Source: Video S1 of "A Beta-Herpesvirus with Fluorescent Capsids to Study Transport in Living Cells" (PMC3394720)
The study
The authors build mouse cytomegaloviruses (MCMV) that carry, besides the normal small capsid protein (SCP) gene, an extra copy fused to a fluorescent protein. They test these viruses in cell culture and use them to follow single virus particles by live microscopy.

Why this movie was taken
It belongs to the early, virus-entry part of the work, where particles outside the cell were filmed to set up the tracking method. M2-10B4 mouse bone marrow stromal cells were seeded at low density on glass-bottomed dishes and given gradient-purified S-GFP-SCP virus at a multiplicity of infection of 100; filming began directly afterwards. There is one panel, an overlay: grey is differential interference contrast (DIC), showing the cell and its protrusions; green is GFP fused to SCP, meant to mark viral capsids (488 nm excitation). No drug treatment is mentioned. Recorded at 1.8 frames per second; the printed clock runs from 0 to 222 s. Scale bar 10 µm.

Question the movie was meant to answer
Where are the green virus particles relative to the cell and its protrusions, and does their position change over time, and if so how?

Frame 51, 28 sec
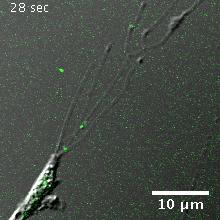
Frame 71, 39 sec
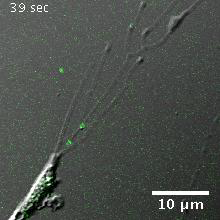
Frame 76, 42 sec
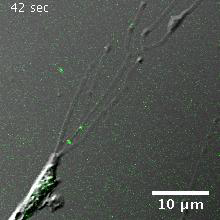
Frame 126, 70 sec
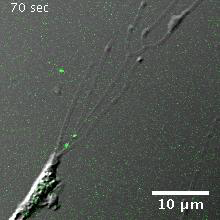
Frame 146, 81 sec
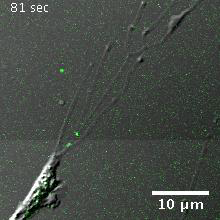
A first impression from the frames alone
A fast inward slide looks too large for a simple slow random walk. The outer particle moves about 1.9 µm toward the body between about 42 and 46 s, while the inner particle on the same process hardly moves, and it then drifts back. The summary's diffusion estimate (0.01–0.03 µm²/s) predicts a typical 4 s displacement of only about 0.3–0.5 µm, so this is roughly a four-sigma step or more. At near 0.5 µm/s it is also much faster than the retrograde surfing cited in the summary (about 2 µm/min). Inference: the motion may be intermittent, with long holds on several attachments broken by release and fast one-dimensional sliding, or a short motor-driven or membrane-tension burst. One event was picked from a short track, and the GFP-SCP signal was smeared at its start, so this is suggestive only.

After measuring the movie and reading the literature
One virus particle makes one fast slide
One of two virus particles on thin processes of a single cell slid about 2 micrometres toward the cell in about 3.4 seconds, too far for the slow random walk measured in the same film, but whether this is a regular stop-and-go way of moving cannot be settled from so few events.

First, what could not be tested: cause. There is no receptor, actin or myosin perturbation here, and the other two movies show intracellular particles. The test for two-state motion as a general property came out mixed, mostly against.

The slide itself is real. On one cell, one of two GFP-marked virus particles moves 2.03 µm toward the cell body between frames 76 and 82, about 0.6 µm/s, and returns half a micrometre by frame 85. Part of that is hand-read; two trackings without hand points give 1.94 and 1.89 µm. The inner particle moves 0.19 µm outward, the knobs almost nothing, a glass-bound particle at most 0.16 µm in 4 s, and the processes do not visibly shift sideways. The green smear is probably chroma compression, and the bead stays visible in luminance.

For a single random walk at D 0.020-0.025 µm²/s such a move has probability 0.00005-0.003; at 0.04 it is 0.03-0.08. The first reader's point that it is too large therefore holds for the D measured here.

The wider reading is weaker. With one criterion for all pieces, three events reach 0.8 µm in 1.7 s: two in the early outer track, one in the late outer, none in the inner. Two step sizes beat one at 1.1 s lag, not clearly at 2.2 s, and not at 3.9 s; without the slide the result depends on sampling phase. The inner particle fits one Gaussian. The only outward jump comes while the inner particle also moves outward 1.10 µm (frames 376-383), which hints at a shared cause such as flow or membrane movement, and by the authors' labels it belongs to the other particle.

I still favour brief loosening of attachment with fast diffusion along the process, at about 45%. A motor burst (20%), tension, flow or fork movement (17%) and an ordinary extreme at higher D (15%) remain; so does a bump, as the slide ended about 1 µm from the inner particle.

Figure S3 draws both tracks with hand-picked runs up to about 0.21 µm/s and does not single out this slide. HSV-1 already shows switching between confined and free motion, HPV-16 shows near one-dimensional diffusion on protrusions, and a review states the idea. What is left is one measured slide of a beta-herpesvirus particle. Many faster tracks, with glycosaminoglycan removal against actin and myosin inhibition, would decide it.

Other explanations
1. Motor- or actin-driven burst, about 20%: all tracked steps of the slide are inward, as are all three early-outer jumps. Against: 0.6 µm/s is about 16 times directed HPV-16 surfing (2.2 µm/min); the rebound. A brief motor burst is not excluded.
2. Membrane tension, flow, or fork movement of adjacent processes, about 17%: the two particles move out together late, and processes converge or merge near them. Against, for the slide: inner particle still, no lateral shift. Axial membrane movement was not measured.
3. One random walk with a higher D, about 15%: P 0.03-0.08 at D 0.04, and a slide picked by eye; inner steps fit one Gaussian. Against: measured D is 0.014-0.025.
4. Artefact, about 3%: still references, motion over several frames, luminance bead. During frames 77-83 the bead carries little green, so identity rests on continuity and on no green particle remaining outside.

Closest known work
Nearest: PMC9412521 (opened, passages): HSV-1 on CHO and HaCaT cells switches between immobile, confined and free motion, with slow and fast populations divided at 0.01 µm²/s; about 1% directed. Many tracks and glycosaminoglycan perturbation. Differs: alpha-herpesvirus, flat surface.
PMC2518865 (opened, passages): HPV-16 on protrusions shows directed motion at 2.2±0.8 µm/min and almost 1D diffusion. Differs: virus, slower directed speed.
PMC2777510 (opened, passages): review; short fast diffusion moves viruses several µm within seconds, linked to few bound receptors. Essentially the proposed idea.
PMC9018114 (opening only): HCMV virions along filopodia; no motion data seen. Lehmann et al. 2005 not found by search, not opened.
Left as new: one measured slide of a beta-herpesvirus particle on a thin process.

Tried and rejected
Two-state motion as a general property: not supported at 2-4 s lag or in the inner pieces. The late outward jump as independent proof of bidirectional slides: withdrawn, the inner particle moves with it. The 195-200 jump (0.89 µm) does not exceed inner-particle moves of 0.93-0.98 µm over 6 frames. Pooling the outer track before and after the overlap, used in checks, mixes two particles under the authors' labels; regrouped by those labels, dBIC at 1.1 s is 12-38 and at 3.9 s negative. False 4.86 µm fit at frame 83 discarded. Drift, splice, focus rejected. Collision: closest approach 1.03 µm at frames 82-83, before the rebound, so a bump cannot be excluded. Step correlation between the particles: -0.13 early, 0.32 late.

